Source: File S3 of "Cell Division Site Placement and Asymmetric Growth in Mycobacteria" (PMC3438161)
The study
The authors use live-cell time-lapse imaging of Mycobacterium smegmatis, a rod-shaped bacterium that elongates from its tips, to ask how it grows and how it chooses where to divide.

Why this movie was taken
To follow a cell-wall synthesis marker in live cells. Strain mc2 155 carries a tetracycline-inducible fusion of M. tuberculosis PBP1a, a peptidoglycan-synthesising enzyme, to mCherry (red). PBP1a was chosen because in related bacteria it marks poles and septa. Expression was induced with 20 ng/ml tetracycline for 3.5 h before imaging under agar at 37°C on a widefield microscope. The blue image with dark rods is presumably the transmitted-light (phase or bright-field) channel. Single panel; 29 frames, stated as one every 10 min; the printed clock (h:min:s) runs from 00:00:48 to 05:01:11. The E-shaped mark at lower right is probably a panel letter, but this is unsure. Scale not stated.

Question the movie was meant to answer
Where is the PBP1a-mCherry signal in the cells over time, and is there any relation between its position and cell length?

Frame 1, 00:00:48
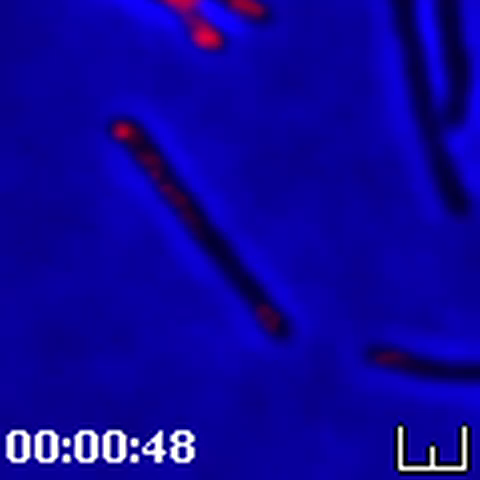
Mycobacterium smegmatis grows by inserting new peptidoglycan near its poles, while its side walls stay comparatively inert, and it divides by building a cross-wall that becomes two new poles. PBP1a belongs to the bifunctional enzymes that polymerise glycan strands from lipid II and cross-link their peptides outside the membrane. The mCherry fusion therefore reports where this enzyme sits, and only indirectly where wall is being made. The experiment asks whether that position shifts as a cell lengthens and prepares to divide.

At the start, the isolated central cell holds its PBP1a unequally. A compact focus fills the pole nearest the strongly labelled neighbours, a weaker patch sits just behind the opposite tip, and faint patches run along the wall of the half nearer the bright pole. No band crosses the cell and no constriction shows, so nothing yet indicates a septum. The brighter pole may be the more active, perhaps older, one, but a single frame cannot show growth or pole age. The patches along the side could be enzyme in transit or surplus from induced expression.

Neighbouring cells range from strongly labelled to undetectable, probably because induction or plasmid dose varies, so brightness between cells says little about wall synthesis.

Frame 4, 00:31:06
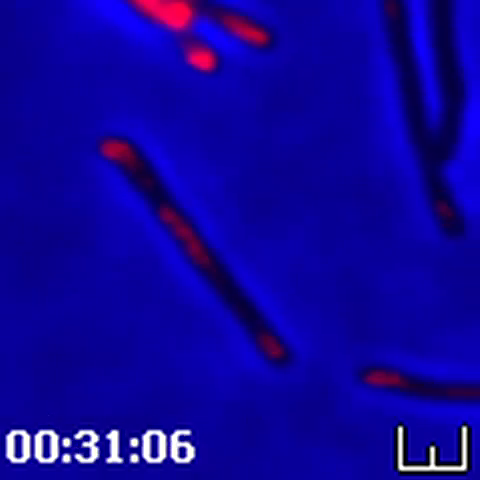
The central cell is gathering PBP1a into an internal zone while keeping enzyme at both poles. The faint patches along its side have given way to a broad patch a little off-centre, toward the originally brighter pole. It was most compact ten minutes ago and is now drawn out along the cell, with a dimmer stretch separating it from that pole. This could be early recruitment to a future division site, where septal synthesis would need such an enzyme. The patch is still elongated, though, with no constriction or cross-band, so wall-associated enzyme without a septum remains possible.

The cell has lengthened only about 5%, too little to link the patch to length or show which pole grows.

The opposite pole has gained signal, though it fluctuates, which weakens my suggestion that brightness marks the more active pole. A previously unlabelled neighbour now has a faint patch near its tip, probably from continuing expression or accumulation of fluorescent fusion.

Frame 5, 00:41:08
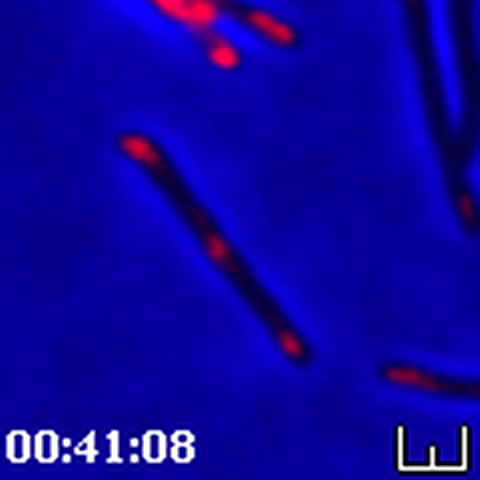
The central cell has drawn its internal PBP1a into one compact focus almost exactly halfway between the poles, where the previous frame showed a drawn-out patch nearer the brighter pole. Only a faint trail remains on that side. Enzyme probably diffuses along the membrane and is held where a division complex is forming. In other bacteria the FtsZ ring recruits septal wall synthases this way, but FtsZ is not labelled here; in other *M. smegmatis* cells, fluorescent M. tuberculosis PBP1 marks poles and, occasionally, septa (PMC2912383). The central position strengthens the division-site reading over scattered wall-associated enzyme. It is not yet proof, since the patch has tightened and spread before, and there is still no constriction or visible cross-wall.

Both poles keep their PBP1a, so any septal recruitment is not emptying them. The dimmer pole's signal has tightened, and at both poles the enzyme now peaks about one cell width behind the end of the outline, consistent with the polar or subpolar growth zones known in mycobacteria (PMC6644302).

The cell lengthened by only about 1%, within measurement error, so the focus moved to the middle and sharpened without a clear change in length.

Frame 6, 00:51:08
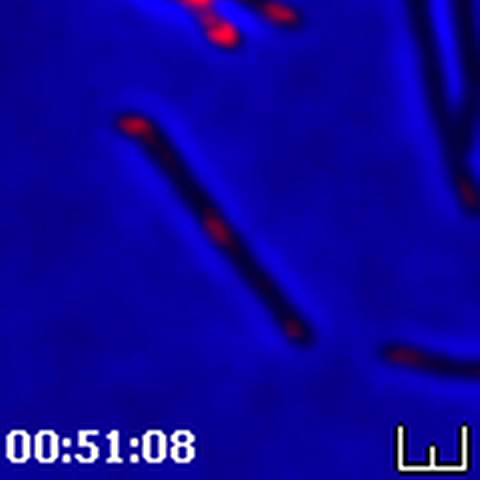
The central cell is holding PBP1a at the same place, still almost exactly halfway between its poles, for a second consecutive frame. That persistence favours enzyme retained at a specific site, probably an assembling division complex, over patches drifting along the membrane. The faint trail toward the brighter pole has largely gone, although the mid-cell patch itself is a little more drawn out along the cell, and there is still no constriction or visible cross-wall.

PBP1a looks dimmer at mid-cell and at both poles, but neighbouring cells fade too. Focus drift or bleaching therefore explains this better than enzyme leaving these sites, and the relative pattern is the safer readout: the pole that began brighter remains strongest, and the other still carries its signal just behind the tip.

Any elongation is only about 1–2%, within measurement error, so the enzyme's mid-cell position has held without a measurable change in length.

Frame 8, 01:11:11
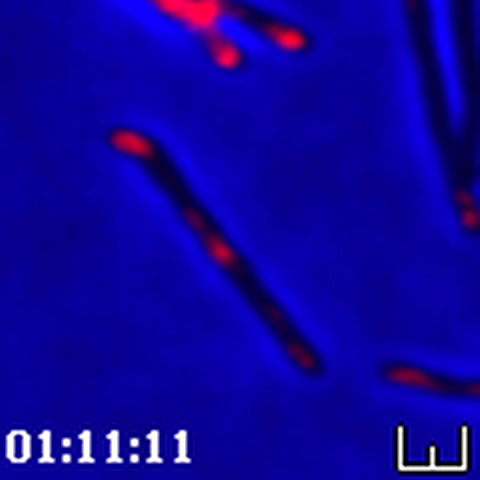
The central cell has clearly elongated while keeping its PBP1a focus halfway between the poles. It is about 7% longer than twenty minutes ago, a change that now exceeds measurement error, and the distance from the focus to each pole has grown by a similar amount. If the focus is anchored to inert side wall, both ends are adding wall at comparable rates, which argues against my early guess that the brighter pole is the more active one. A site that instead re-centres as the cell grows would give the same picture.

The mid-cell focus has brightened, with a fainter satellite patch toward the brighter pole, possibly enzyme not yet captured by the division site. No constriction or cross-wall shows. The brighter pole's PBP1a now extends further back from the tip, while the other pole's remains weak and drawn out.

Neighbouring cells brighten too, so much of this gain is probably recovered focus or continued expression. That makes bleaching a poor explanation for the earlier dimming.

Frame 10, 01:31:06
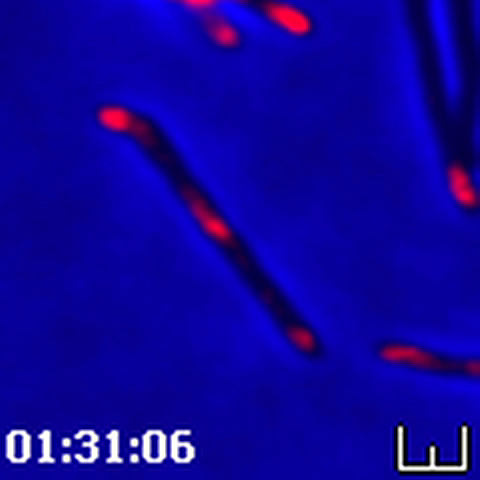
The central cell is building up PBP1a at mid-cell and both poles while it elongates slowly. The satellite patch has merged into the mid-cell focus, leaving a bright core with a tail only toward the brighter pole. Membrane-diffusing enzyme may be captured by a division complex there, but no constriction or cross-wall shows yet.

At the brighter pole, PBP1a has concentrated at the very tip, with a faint trail behind it. The opposite pole has regained a tighter focus, still just behind its tip. The cell is about 3% longer, near measurement error. Its bend provides a rough landmark on the side wall: the bend-to-focus distance has barely changed, while the segment from bend to tip appears slightly longer. This favours an anchored focus with growth at the ends over a continually re-centring one.

Several neighbours also brighten, though one pole in the labelled cluster dims, so local redistribution probably adds to continued expression or focus changes.

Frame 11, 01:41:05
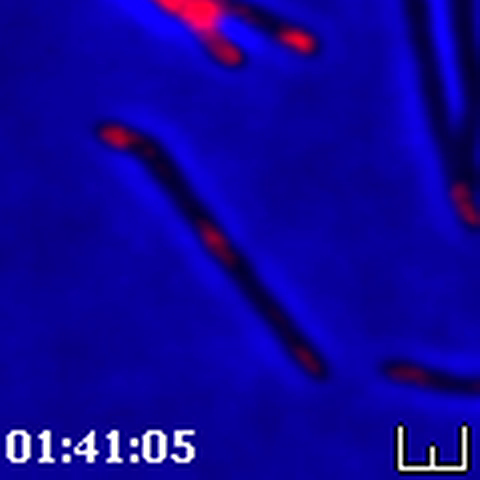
The central cell still holds PBP1a around mid-cell, but the enzyme has redistributed within that zone. The longer tail toward the brighter pole has gone, the brightest part now lies slightly on that pole's side of the middle, and a short, dimmer trail points the other way. This reversal weakens my idea that the tail was enzyme being captured from one side. It also means the focus is not rigidly fixed relative to the bend, although the patch as a whole has hardly moved. More likely, PBP1a exchanges along the membrane within a broad zone, probably held there by partners, rather than sitting in a finished ring. There is no constriction or visible cross-wall.

PBP1a dims at mid-cell and both poles, and in several neighbours too, so focus or illumination explains this better than enzyme loss. The opposite pole's signal is again drawn out behind its tip. Any elongation is about 2%, within error.

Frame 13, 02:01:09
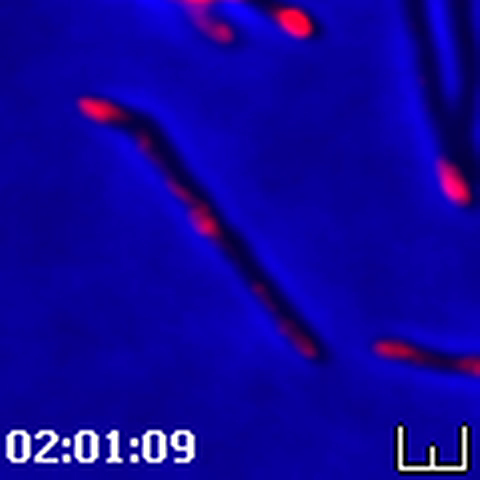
The central cell is elongating again at both ends. It is about 5% longer than twenty minutes ago. The stretch from the bend to the PBP1a-rich pole has lengthened in two successive steps, while the distance from mid-cell to the dimmer pole looks nearly unchanged. That second distance is unreliable, because the mid-cell patch shifted toward the brighter pole in the earlier frame. Measured from the frame before that shift, the two outer segments have gained almost the same amount. The brighter pole is therefore not clearly leading, and the amount of PBP1a at a pole does not yet predict its growth.

The mid-cell zone has regathered into a compact focus near the middle, so its earlier tail reversal was transient. PBP1a also lies in fainter patches back toward the bend, and in a patch toward the dimmer pole, probably enzyme outside the main sites as expression continues. These patches seem confined to one wall, but signal is shifted the same way in neighbouring cells, so a channel offset explains that better than one-sided wall synthesis. No clear constriction shows.

Several neighbours brighten too, limiting what the central cell's gain says about recruitment.

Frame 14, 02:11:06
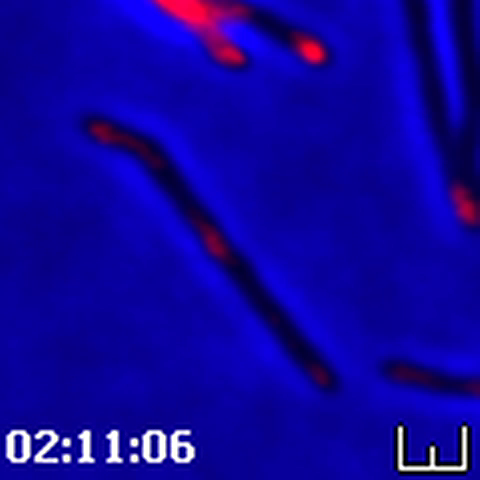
The central cell keeps its three PBP1a sites, mid-cell and both poles, while weaker patches between them fade or spread out. The mid-cell patch still lies about halfway along the cell, with a faint tail toward the brighter pole. The patch halfway toward the dimmer pole has nearly vanished, but the brighter pole has also lost more than half its signal and most neighbours dim. General loss of focus therefore explains the fading, and says little about how long PBP1a stays on the side wall. What holds is the ranking: the three main sites outlast the weak patches as visible signal. At the brighter pole, a faint trail now runs from the tip around the bend, perhaps enzyme spread along the membrane. No clear constriction or cross-wall shows.

The signal now lies along the cell axis, supporting a channel offset in the previous frame over one-sided synthesis. It ends just short of both tips.

Elongation is about 2–4%, near error. The bend-to-tip gain persists despite the dimmer pole signal, so brightness alone did not create it.

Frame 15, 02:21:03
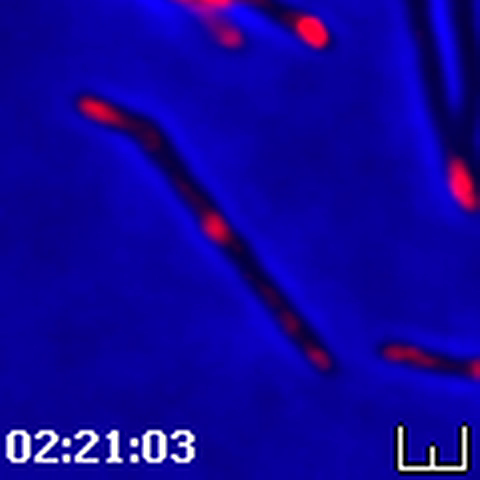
The central cell has regathered PBP1a at mid-cell into a compact focus spanning most of its width, where ten minutes ago it was a dim, drawn-out patch. Repeated return to the same place suggests that a lasting site, probably an assembling division complex, retains exchanging enzyme. There is still no clear constriction, so septal synthesis remains unproven.

The cell is only about 2% longer, near error, with the small gain between the bend and the PBP1a-rich pole. One interval is too short to rank the ends: over the last fifty minutes that segment and the one from mid-cell to the dimmer pole have gained similar lengths, while the bend-to-focus distance has hardly changed. This fits growth at both ends around older wall that carries the focus. Because both ends gain equally the focus stays central, so its position alone does not exclude re-centring.

PBP1a also brightens at both poles, and fainter patches appear at the bend and behind the dimmer pole. Several neighbours brighten too, so better focus probably reveals much of this side-wall enzyme; new recruitment is not required.

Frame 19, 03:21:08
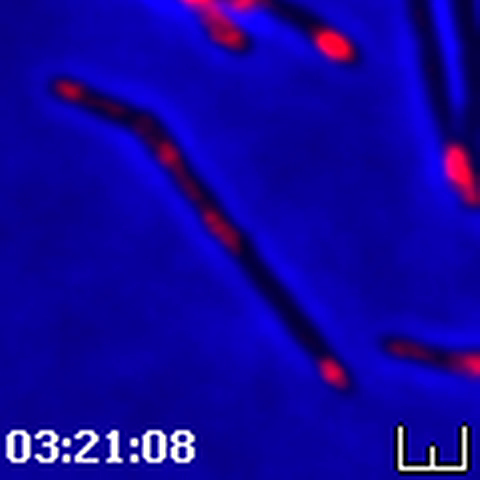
The central cell is now elongating unequally while its two halves come to differ in PBP1a content. It is about 14% longer over the hour, with the largest gain between the bend and the originally brighter pole and a smaller one toward the other pole. The mid-cell patch therefore now lies slightly nearer that second pole, which supports an anchored site over one that re-centres, though the softening bend is a poorer landmark.

Side-wall PBP1a has cleared from the half beyond the patch. In the bend-side half it has spread from beside mid-cell toward the bend, where a separate focus now sits. This contrast, with an abrupt edge at the patch, could mean that a forming septum limits membrane exchange. A slight shoulder in the outline there is suggestive, but no clear constriction or cross-wall shows.

The originally dimmer pole has tightened its signal over several frames. The other pole dims only in the latest, so a lasting reversal of dominance is unproven.

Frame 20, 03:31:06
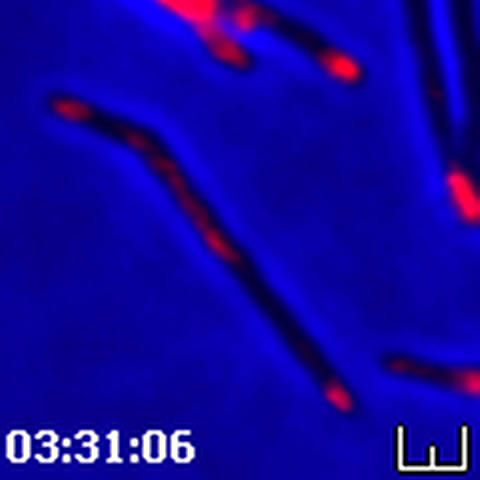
The central cell is redistributing PBP1a within its bend-side half while the other half stays nearly clear. The separate focus just past the bend has dimmed by about half, although a thickening remains in its place, and a weak, almost continuous trail now runs from the bend to the mid-cell patch. Whether that focus is a passing cluster or a lasting second site is therefore open. The mid-cell patch remains the brightest internal site, at an almost unchanged distance from the bend, which supports an anchored zone.

The contrast between halves has lasted a second frame, as a membrane barrier would predict. However, the patch now fades gradually into the clear half, so its edge is weaker evidence for a septum than I suggested. There is still no clear constriction or cross-wall.

The originally dimmer pole again carries the stronger PBP1a signal, although both poles have dimmed. The cell is about 2% longer, near error, with most of the apparent gain between mid-cell and that pole. Growth may now be less biased toward the originally brighter pole, but one interval cannot establish a switch.

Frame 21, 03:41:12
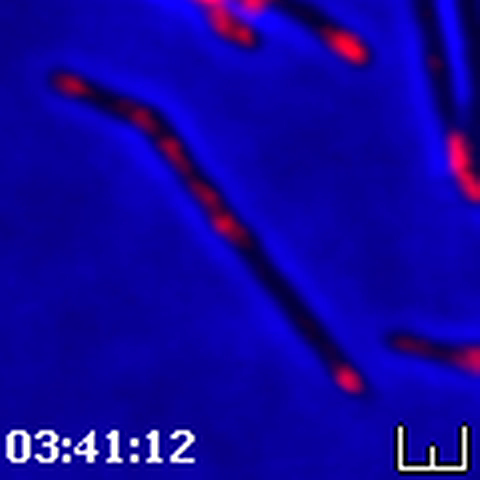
The central cell is holding PBP1a in several separate patches through its bend-side half, while the half beyond mid-cell stays nearly clear. The weak trail has resolved into patches at the bend, just past it and close to mid-cell. The two nearest the bend match thickenings in the previous frame, so they are local accumulations that keep their places for at least ten minutes; softer focus may have blurred them together.

The contrast between halves is now stronger evidence of compartment-like separation: both poles and the bend-side patches are brighter, yet no comparable patches appear in the clear half. A septal membrane could block exchange, although unequal retention along the side wall would look similar. The mid-cell focus keeps its distance from the bend, with a short tail tapering toward the clear half. No clear constriction or cross-wall shows.

The originally dimmer pole has the stronger signal again. Elongation is about 2%, within error, so a growth switch remains unproven.

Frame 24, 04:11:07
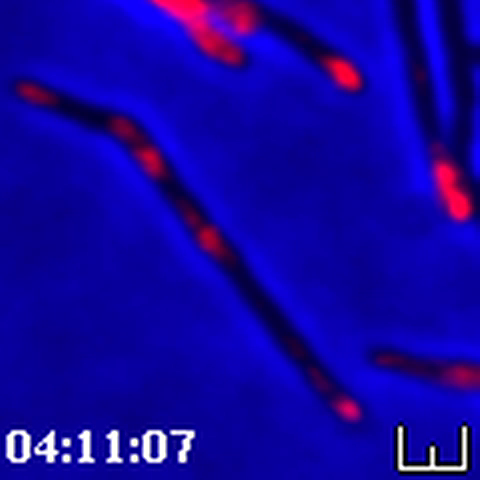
The central cell is now elongating at both ends while its internal PBP1a gathers into two main sites. It is about 7% longer over thirty minutes, with gains between the bend and the originally brighter pole and between mid-cell and the other pole. That other pole's outline has begun to blur, as if its tip were tilting out of the focal plane, so its share can only be estimated. The bend-to-focus distance barely changes, as expected if both poles add wall around inert side wall. Growth therefore does not clearly favour one pole, even though the originally dimmer pole keeps the stronger signal.

The patch just past the bend has strengthened to rival the mid-cell focus and kept its position, with the wall between them partly clearing. It has now held this place for about fifty minutes, so it is a lasting accumulation. It could be a second division site or simply a long-lived membrane cluster.

Weak patches have appeared behind the originally dimmer pole, so the far half is no longer clear, though the stretch beside mid-cell still is. This weakens the case for a barrier without excluding one, since separated compartments could each make enzyme. No clear constriction or cross-wall shows.

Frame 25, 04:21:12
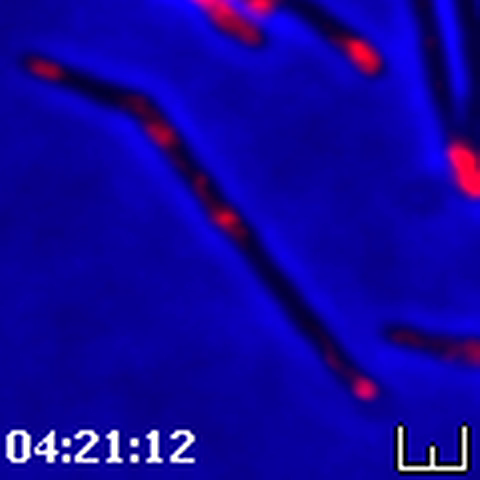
The central cell is again favouring mid-cell over the patch past the bend, so the two internal PBP1a sites no longer look equal. The mid-cell enzyme has tightened into a bright core across much of the cell's width, with its short tail still tapering into the clear stretch. Meanwhile the patch past the bend and its neighbour at the bend have dimmed. That patch is still present, so it is a persistent accumulation. A single ten-minute dip, in a signal that has fluctuated throughout, says little either way about a second division site. Thin signal between the two sites suggests they still share membrane-bound enzyme.

The brightest points of the two sites lie slightly farther apart, probably because enzyme shifted within each patch rather than because side wall was inserted between them.

The originally dimmer pole has concentrated its PBP1a into a rounder focus with a faint trail behind it, as enzyme retention near a growing tip would produce. Elongation is too small to measure reliably. No constriction or cross-wall is clear.

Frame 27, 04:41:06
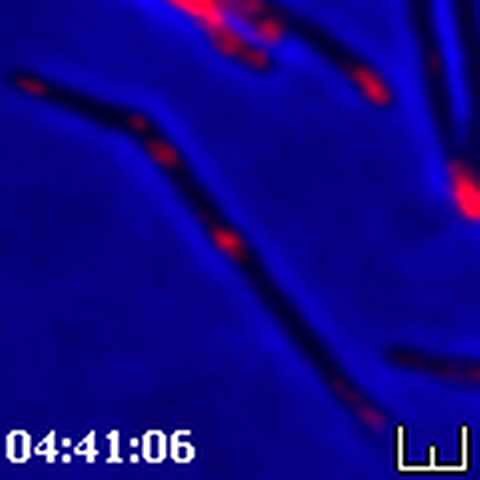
The central cell is elongating again, with the measurable gain between the bend and the originally brighter pole, while its internal PBP1a sites stay put. That arm is about 12% longer over twenty minutes. Growth of the other end cannot be judged, because its outline has blurred badly: that tip is probably tilting out of the focal plane. The spacing between the bend-side patch and mid-cell focus barely changes, as expected if both sit on inert side wall. The mid-cell focus probably lies further off-centre, somewhat beyond halfway from the clearly growing end.

The bend-side patch brightened together with the mid-cell focus, then both dimmed, as did the neighbours and the transmitted light, so the latest dimming is largely shared illumination or focus. The mid-cell focus remains stronger, and signal between the two has largely cleared, though general dimming could hide it.

The originally dimmer pole lost its round focus while other sites brightened, then partly recovered as a drawn-out patch. Its outline blurred in the same frame, so tilting explains the loss better than enzyme leaving that pole. No clear constriction or cross-wall shows.

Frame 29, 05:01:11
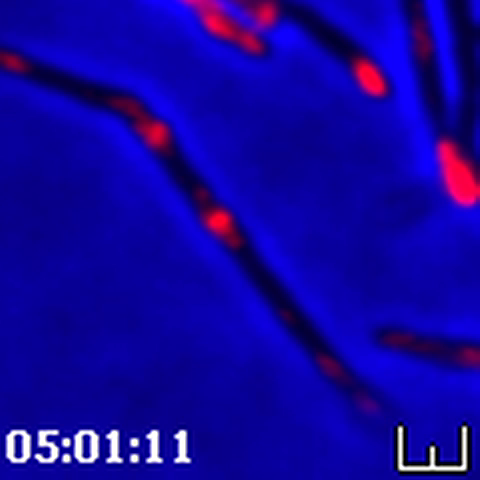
The central cell ends the movie still elongating, holding PBP1a at both poles and two internal sites, without visible division. Its originally brighter pole has reached the field edge and the other tip is blurred, so total length is uncertain, but the stretch from the brighter pole's signal to the bend-side patch is about 8% longer. The spacing between the internal sites is almost unchanged, again fitting polar growth around inert wall.

Both internal sites have brightened and tightened across much of the cell's width, and a small satellite beside mid-cell strengthened, then faded, as exchanging enzyme would. Neighbours brighten too, so part of this is recovered illumination or focus. The originally dimmer pole stays weak while signal persists behind it, and its outline is still blurred, so tilting out of focus is the simplest explanation.

Over five hours the mid-cell site appeared early and persisted, whereas the bend-side site emerged only after substantial elongation. That hints that longer cells add PBP1a sites, but one cell cannot separate length from time or prolonged induction. Without constriction or a clear cross-wall, neither site is proven septal.

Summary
*M. smegmatis* lengthens by adding peptidoglycan near its poles. PBP1a-mCherry reports where one wall-building enzyme sits, not its activity. At 00:00:48 the central cell held its PBP1a at unequal poles and in faint patches along one half. These gathered about a third of the way along the cell, and by 00:41:08 formed a focus at mid-cell, which still marked the middle at 01:11:11. The patch tightened and spread repeatedly but kept returning to the same region, as exchanging enzyme held at a lasting site would. Much of the brightness fluctuation was shared with neighbours, so positions are safer evidence than intensities.

The cell lengthened about 1.9-fold by 05:01:11, with one tip then at the field edge. Wall was gained on both sides of the mid-cell focus: between 00:41:08 and 03:41:12 the brighter-pole side grew about 60% and the other about 50%, equally at first and with a modest bias toward the initially brighter pole later. The central wall kept nearly constant spacings, as inert side wall should. PBP1a spread through the bend-side half by 03:21:08–03:41:12, and a second site just past the bend rivalled the mid-cell focus at 04:11:07 and 05:01:11. Polar brightness did not reliably predict growth, and the late loss of signal at the originally dimmer pole coincided with that tip tilting out of focus. No constriction or clear cross-wall appeared, so neither site is proven septal.

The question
The movie answers this partly. It shows clearly where PBP1a sat: at or just behind both poles, near mid-cell from about 00:41:08 (also 01:11:11 and 02:11:06), and at a second internal site visible from about 03:21:08 and strong at 05:01:11.

A fixed relation to length is not shown. The first focus reached half-length when the cell was only about 6% longer than at the start, and it moved there with almost no elongation. The second site appeared at about 1.6 times the starting length. The mid-cell focus later lay slightly off-centre, so it behaved more like a fixed site than one tracking half-length. A cell in another movie of the same study showed an internal spot at roughly half the length this cell had when its focus formed, assuming the same magnification, which argues against a threshold length. One cell cannot separate length from time or prolonged induction.

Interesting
The bend began only a little over one cell width behind the original tip, and the arm beyond it then grew about six-fold. It probably marks, roughly, the junction between old wall and wall made during the movie, with the second PBP1a site just on the old side, near the former pole. Confidence is moderate, since the bend softens. Pulse-chase labelling with fluorescent D-amino acids would test this.

The cell nearly doubled in length and held a mid-cell focus for over four hours without visible division. In another cell of the same study a notch opened at the spot about three hours after it became prominent, so a long delay is not unusual here. Excess wild-type PonA1, the same enzyme, induces ectopic poles and inhibits multiplication in *M. smegmatis* (PMC4483258), although an inducible PBP1-RFP was reported as non-toxic (PMC2912383). Extra PBP1a could therefore delay division, or septation could be hidden at this resolution. Confidence is high that no separation was visible, low about cause. Septal membrane dye, FtsZ imaging, and uninduced and empty-vector controls would help.

A neighbour with almost no signal at first developed an intensely labelled pole by 05:01:11, while much of its visible body stayed dark. Polar retention may outlast or exceed side-wall retention. Confidence is moderate, because expression and focus vary. Photobleaching recovery at poles and side walls, alongside a catalytically inactive fusion, could distinguish binding from wall-synthesis activity.

